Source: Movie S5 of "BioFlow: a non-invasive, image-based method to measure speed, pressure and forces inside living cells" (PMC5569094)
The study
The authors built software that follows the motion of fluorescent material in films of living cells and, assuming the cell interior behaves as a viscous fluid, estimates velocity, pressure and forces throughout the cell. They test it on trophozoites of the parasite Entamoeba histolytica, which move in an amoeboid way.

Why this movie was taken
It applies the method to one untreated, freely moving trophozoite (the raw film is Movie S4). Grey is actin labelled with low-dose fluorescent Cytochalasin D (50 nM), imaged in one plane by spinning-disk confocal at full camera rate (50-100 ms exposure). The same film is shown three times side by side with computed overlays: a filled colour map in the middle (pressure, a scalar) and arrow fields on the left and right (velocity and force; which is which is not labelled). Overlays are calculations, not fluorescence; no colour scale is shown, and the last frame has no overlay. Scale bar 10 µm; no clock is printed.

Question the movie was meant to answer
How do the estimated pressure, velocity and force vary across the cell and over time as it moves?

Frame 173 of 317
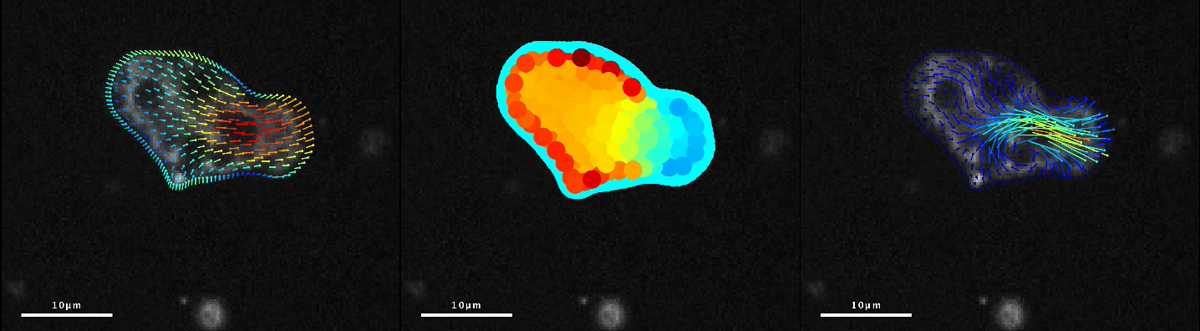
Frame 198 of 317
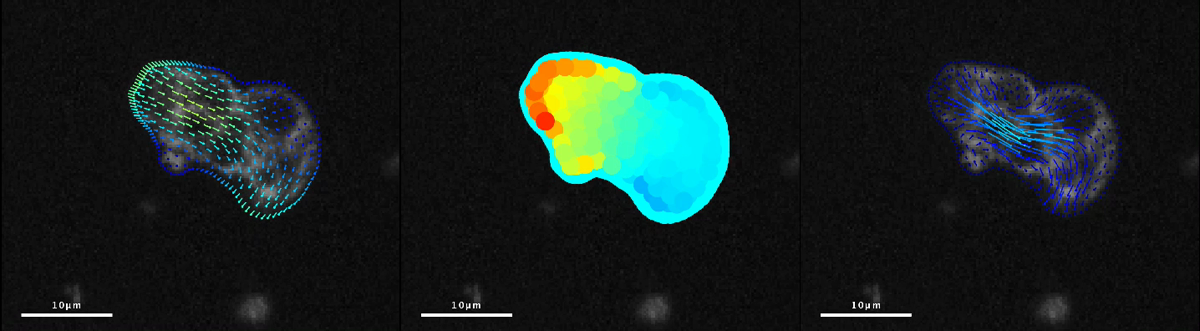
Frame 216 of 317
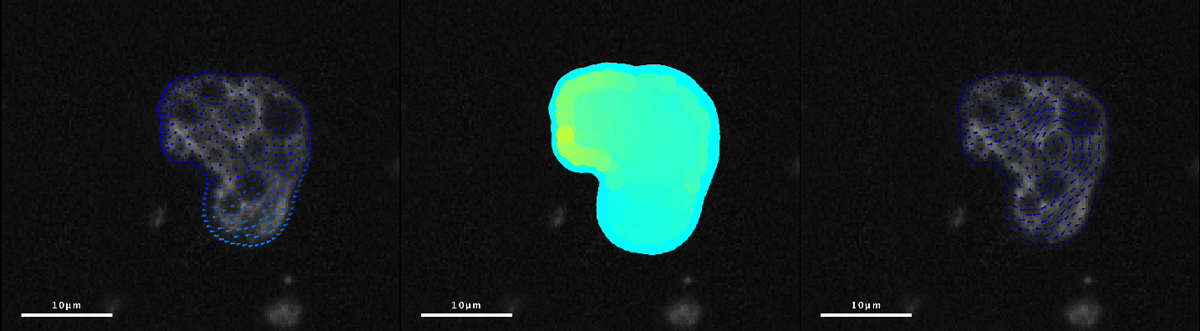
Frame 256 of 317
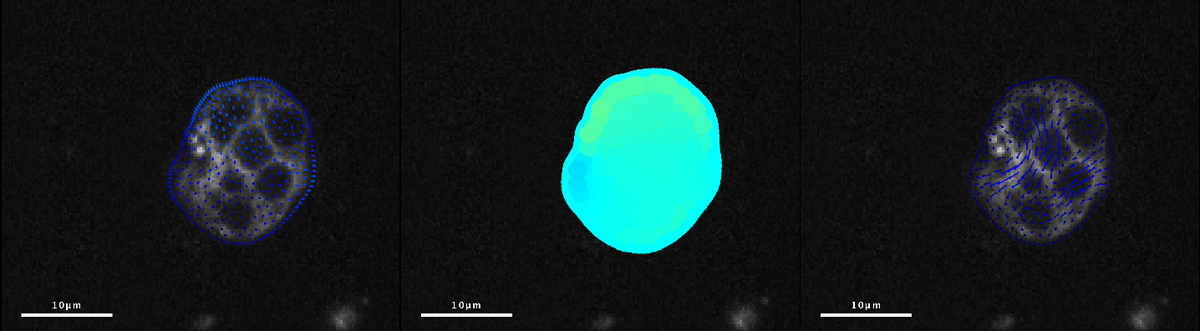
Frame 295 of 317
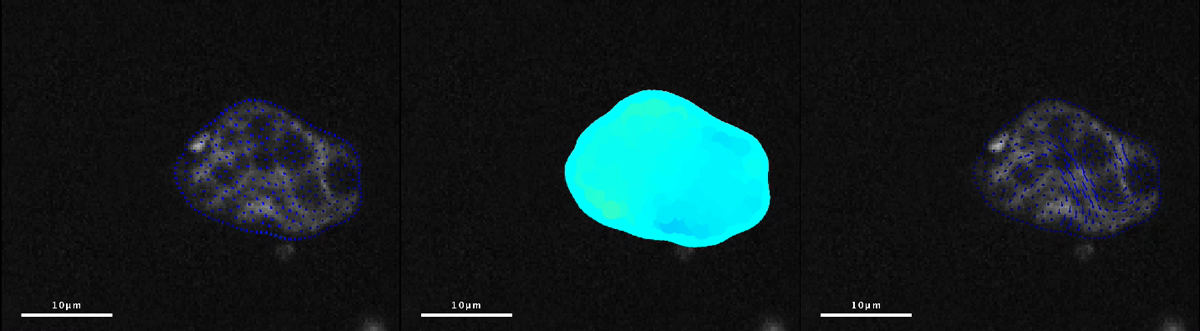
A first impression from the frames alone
A compact actin focus stays nearly fixed in space while the cell repolarizes around it. Seen: from 173 to 181 the bright spot barely moves although the body surges. From about 253 to 298 it holds nearly the same position while a new front extends on the opposite side. Its role changes from rear tip to idle knob to rear again. Inference: it may be an anchor, such as an adhesion or a tethered uroid remnant, that the soft body pivots around rather than a motor that pushes it. This could explain why it survives several reversals. Whether it is one structure throughout is uncertain, because the spot near 235-253 may be newly compacted actin. Actin aggregation caused by Cytochalasin D is another explanation.

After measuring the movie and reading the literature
An amoeba's bright rear spot briefly stays put
In one crawling Entamoeba, for about five seconds, a bright actin spot at the old rear hardly moved while the cell pushed out on the other side, but an earlier rear spot slid with the cell and the two cannot be shown to be one structure.

The tests that would show an anchor, namely substrate contact, another actin label and ablation, cannot be made on these films. What can be tested is motion, and the result is mixed.

Entamoeba trophozoites crawl by pushing out rounded protrusions while the rear contracts. The first reader proposed that one bright actin spot stays nearly fixed while the cell repolarizes around it. I checked this in the raw film (Movie S4).

The late part holds. From frame 253 to 298, about 4.6 s, the spot moved 0.34 µm while the cell centroid moved 3.30 µm. Optical flow makes it the quietest point in the cell, and the method recovered an imposed shift of this spot (3.21 of 3.20 px). The surroundings moved only 0.74 µm, so the whole old rear is at rest. Debris outside moved at differing velocities, which argues against stage drift.

The early part depends on where the window starts. From 173 to 181 the tip moved 0.45 µm, but in the 0.7 s before that it was drawn in 2.42 µm, faster than the cell body. It was then among the most mobile points (94th percentile).

The two cannot be joined. Tracks from each end fail at 202 and 209, where the tip breaks into lobes. The later spot has average brightness at frame 212, reaches 2.8 times the cell mean by 265, and fades in place near frame 300.

Nor is it a rule. The brightest spot stayed put in 1 of 5 overlapping 45-frame windows. In Movie S8 the one trackable rear dot drifted 1.86 µm. In favour of a local hold, the brightest spot was also nearly still in a short early surge (frames 25-33), and the paper's own flow map swirls around a slow centre near that bright cluster.

The ordinary explanation fits best: contracted rear actin, dispersed and rebuilt, in a trailing edge that pauses between retractions. Rear F-actin, uropods that gather adhesion molecules, and adhesive dots and plates are known in this species. A point adhesion in the late window is possible but untested, and an aggregate caused by the Cytochalasin label is not excluded, although the authors report unchanged shape and speed.

The paper suggests that reorientation forces may come from the substrate, citing this movie, and shows the rear tip without comment (Fig. 3a). I found no tracking of the spot. What remains new is one measured five-second episode in one cell.

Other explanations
1. Point adhesion in 253-298 only (about 20%). For: quietest point in the cell; debris flows past; dot-like contacts 1-3 µm and a rear adhesive plate are known (PMC5986921). Against: one plane of unknown height, no substrate signal; 1 of 5 45-frame windows; the S8 dot drifts.
2. Aggregate caused by the Cytochalasin label (about 10%). For: the label is the drug; some pixels saturate. Against: stated no effect on shape or speed at 1-100 nM; lobes rearrange and fade fast. Not excluded.
3. Endocytic or macropinocytic ring: lobes form a small ring at 216-252 (about 7%).
4. Tracking, drift or overlay artefact (about 3%). Against: raw film, two methods, positive control.
The single lasting pivot over 173-298 is disfavoured: 94th-percentile motion in 165-173 and identity lost.

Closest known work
Nearest: PMC5986921 (passages opened). Same: dot-like adhesive actin 1-3 µm across at the cell bottom and a large adhesive plate forming at the rear of a live trophozoite. Left as new: only the measured near-stillness of one rear focus for 4.6 s while the cell extends the other way, in one cell.
PMC3071361 (opened): uropod as rear fold that accumulates adhesion molecules and is discarded; no kinematics.
PMC11302856 (opened): rear F-actin on glass; podosomes on fibronectin may anchor the cell; no stationary rear spot in passages read.
PMC10217974 (opened): podosome-like dots and plates on glass, reduced by wortmannin.
PMC8666840 (not opened; abstract only): traction patterns and actin waves in Dictyostelium.

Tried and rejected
Failed attempts, discarded: a Laplacian with zero time sigma and wrong seeds in Movie S8. In a check the second S8 focus gave one frame only. Rejected: rigid stage drift, overlay artefact, optical flow blind to spot motion (positive control), one structure from 173 to 298, and a general rule that bright spots stay still. Near-still points of some kind (0.15-0.35 µm) also occur in 3 of the other 4 45-frame windows, away from the brightest spot; some may be tracers left in background.

